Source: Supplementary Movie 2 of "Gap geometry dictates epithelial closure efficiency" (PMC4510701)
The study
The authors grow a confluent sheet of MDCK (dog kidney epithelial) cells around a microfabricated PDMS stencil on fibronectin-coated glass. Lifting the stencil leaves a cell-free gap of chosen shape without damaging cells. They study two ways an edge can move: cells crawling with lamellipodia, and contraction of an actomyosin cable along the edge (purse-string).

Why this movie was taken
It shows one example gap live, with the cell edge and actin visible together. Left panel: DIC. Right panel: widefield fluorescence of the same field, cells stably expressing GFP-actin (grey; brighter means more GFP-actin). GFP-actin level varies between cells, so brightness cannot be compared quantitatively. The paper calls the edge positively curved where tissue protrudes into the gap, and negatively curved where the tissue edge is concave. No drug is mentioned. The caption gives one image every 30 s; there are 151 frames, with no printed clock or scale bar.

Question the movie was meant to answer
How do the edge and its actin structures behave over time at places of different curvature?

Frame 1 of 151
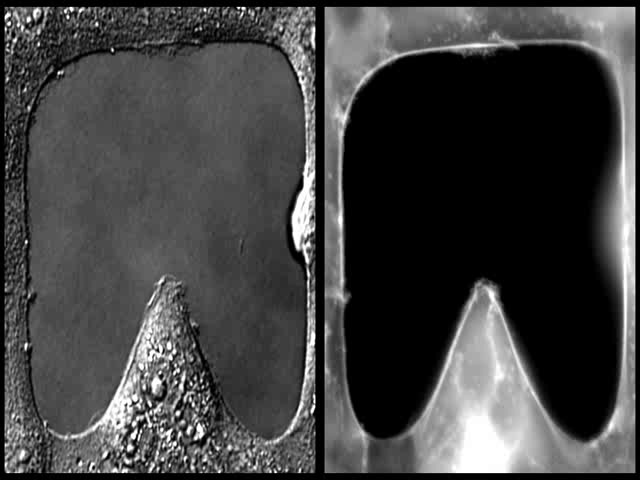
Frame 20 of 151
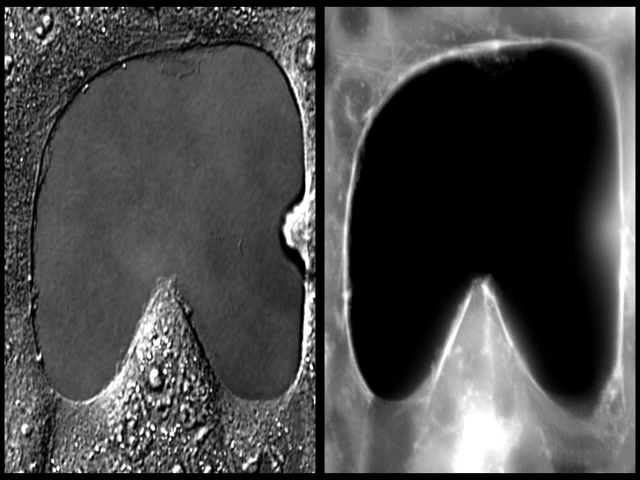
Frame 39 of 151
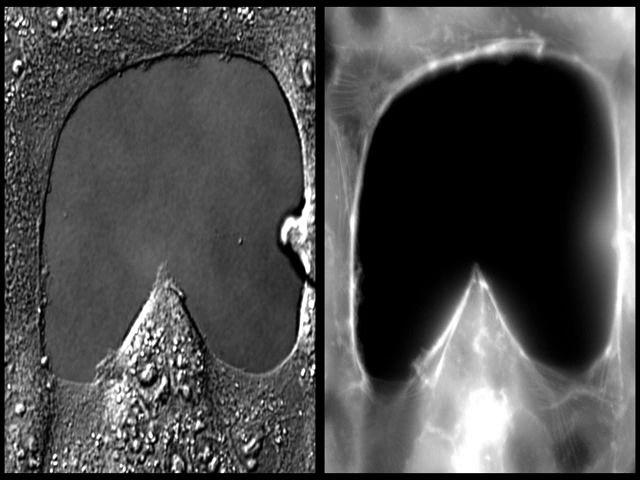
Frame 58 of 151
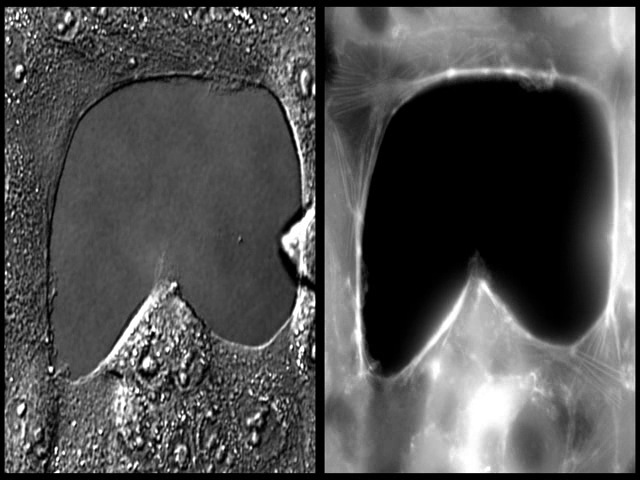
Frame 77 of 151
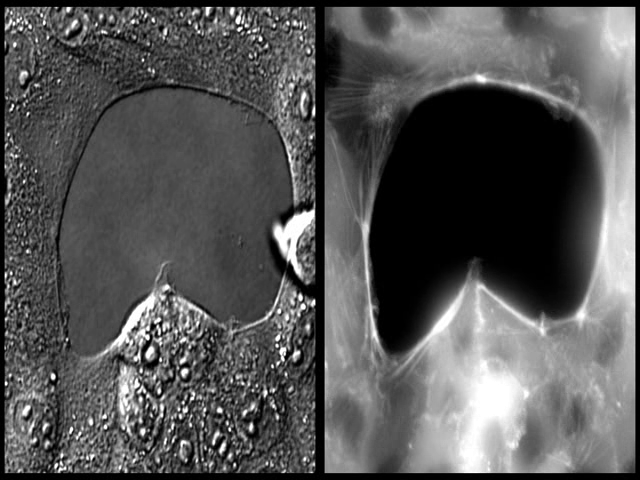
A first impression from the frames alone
Gap area falls at a roughly constant rate although the free edge becomes several times shorter. Seen (rough areas read by eye from the fluorescence contact sheets, not segmented): about 29, 22.5, 15.5, 12, 8.5, 6 and 3 thousand sheet pixels at frames 1, 39, 77, 96, 114, 133 and 151. That is a loss of about 300-400 pixels per minute throughout, while the perimeter falls about fourfold. Known: an edge moving at a fixed normal speed loses area in proportion to its perimeter, so the rate should have fallen strongly. An edge whose normal speed is proportional to its curvature loses area at a constant rate whatever its shape. Inference: overall closure resembles a curvature-driven (line-tension) law, even while one part of the edge stands still. The local behaviour does not fit simple curve shortening: the tip does not retract and nearly straight walls advance. The constancy may therefore be a coincidence of crawling early and cable contraction late.

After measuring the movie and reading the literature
Gap closes at nearly constant area rate
A hole in a sheet of kidney cells lost area almost steadily while its edge became four times shorter, as the paper already reports, but this steadiness does not show that a tightening cable drives the closing, because early on most of the edge's advance did not depend on how curved it was.

The first reader saw a gap losing area steadily while its edge became several times shorter. That is correct for this gap. Segmenting all 151 DIC frames gives 7182 to 668 um2 at 89 um2/min while the perimeter drops from 385 to 94 um. The rate falls about 15% from first to last fifth; its exponent against perimeter is 0.18, where a constant-speed edge from the same outline gives 0.91. The fluorescence panel agrees less well (0.31-0.53), and at its strictest threshold slightly prefers loss proportional to perimeter, probably because glow from debris counts as tissue.

It is not new. The paper states that area decreased near-linearly irrespective of shape, plots it for three shapes, and fits lines for three fibronectin doses and two inhibitors. In 7 other gaps the pattern is looser: a line clearly beats perimeter-proportional loss in 5, and exponents run from -0.57 to 0.70.

The interpretation, an overall line-tension law, is not supported. Under that law flat edges stand still and all loss comes from curvature. Here near-flat edge advances at about 10-12 um/h in the first 15 minutes. Early in closure the curvature-tied share of the advance is 4-13% in this gap and 13-31% in the other 7, while simulated curve shortening measured the same way reads 93%, and still 48% with 2 um of outline noise. All 8 gaps lie below it. Nor does linearity identify mechanism: blebbistatin and CK666 gaps both give R2 near 0.99, as would a constant-speed edge.

What fits best is a mostly curvature-independent advance plus a smaller curvature-dependent one, close to the reader's own fallback and to the paper's two-force model. Naming these parts crawling and cable is inference; this movie has no perturbation.

I considered whether the speed-curvature relation itself shifts with time. Fitted curvature-independent speed rises from early to late in 7 of 8 gaps, but the control went against reading much into it: a fixed law with 2 um noise produces a similar rise and the same pooled-fit mismatch. Late-stage curvature shares are unreliable for the same reason. This gap's area budget still sits awkwardly with fixed linear laws, so it remains a weak lead.

Two limits: the Fig. 2c panel printed as 60 min matches frame 151, which is 75 min at the stated interval, and tissue friction, an ordinary reason for a shrinking hole to speed up, was not tested; the relevant paper could not be opened.

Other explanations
(1) Overall line-tension (curve-shortening) law, the first reader's inference: about 5%. For: exponent 0.18 is close to its 0. Against: early shares above, 8 of 8 gaps; near-flat edge advances at 9.6-12.5 um/h in the first 15 min. CK666, with crawling inhibited, comes closest (share 0.31 early, 0.52 late) yet its exponent is not the lowest.
(2) Constant edge speed: about 3% here (exponent 0.91 expected, 0.18 found), but FN5 at 0.70 is near it.
(3) One fixed velocity-curvature law: about 22%. For: the paper plots one; my pooled law's early excess and late deficit (8 of 8 gaps; typically 1.1 to 0.87) are reproduced by a fixed law with 2 um outline noise (1.10 to 0.87). Against: fixed linear laws with a small enough early slope lose rate too fast (v0=14, b=150: 98 to 55 um2/min; measured about 91 to 79). A non-linear fixed law was not simulated.
(4) Segmentation or timing artefact: about 5%.
(5) Border force against tissue friction/viscosity: compatible with the best explanation; not tested.

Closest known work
PMC4510701 (opened; source) is the nearest: same near-linear area in many more gaps. What is left as new is only the perimeter comparison and the demonstration that linear area does not identify the mechanism.
PMC6181425 (opened): crawling plus purse-string model; with cable assembly area decays in two exponential phases; cites constant speed for crawling and curvature-proportional cable drive.
PMC4309897 (opened): non-adhesive gaps, non-linear closure that speeds up, tension rising with curvature; no crawling in the gap.
PMC3053312 (opened): crawling-only MDCK model; passages read do not address constant area rate.
PMC3907253 (border forces and friction): not available; relevance from memory.
PMC12527913, PMC10482382: abstract openings only; crawling at convex and cables at concave edges.

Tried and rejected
- R2 as the test of linearity (constant speed gives 0.990).
- A check perimeters of the other movies used the wrong panel stretch (1.41); recomputed with 2.2-2.3 in a check, exponents almost unchanged.
- First curve-shortening simulation unstable, redone; the constant-speed run in a check misbehaved, so a check is used.
- Late-stage curvature shares and late flat-edge speeds as evidence: dropped after the noise control.
- Exponent as a readout of mechanism: CK666 0.33, blebbistatin -0.21, reverse of simple expectation; one gap each, blebbistatin mask disturbed by caption text and halo.

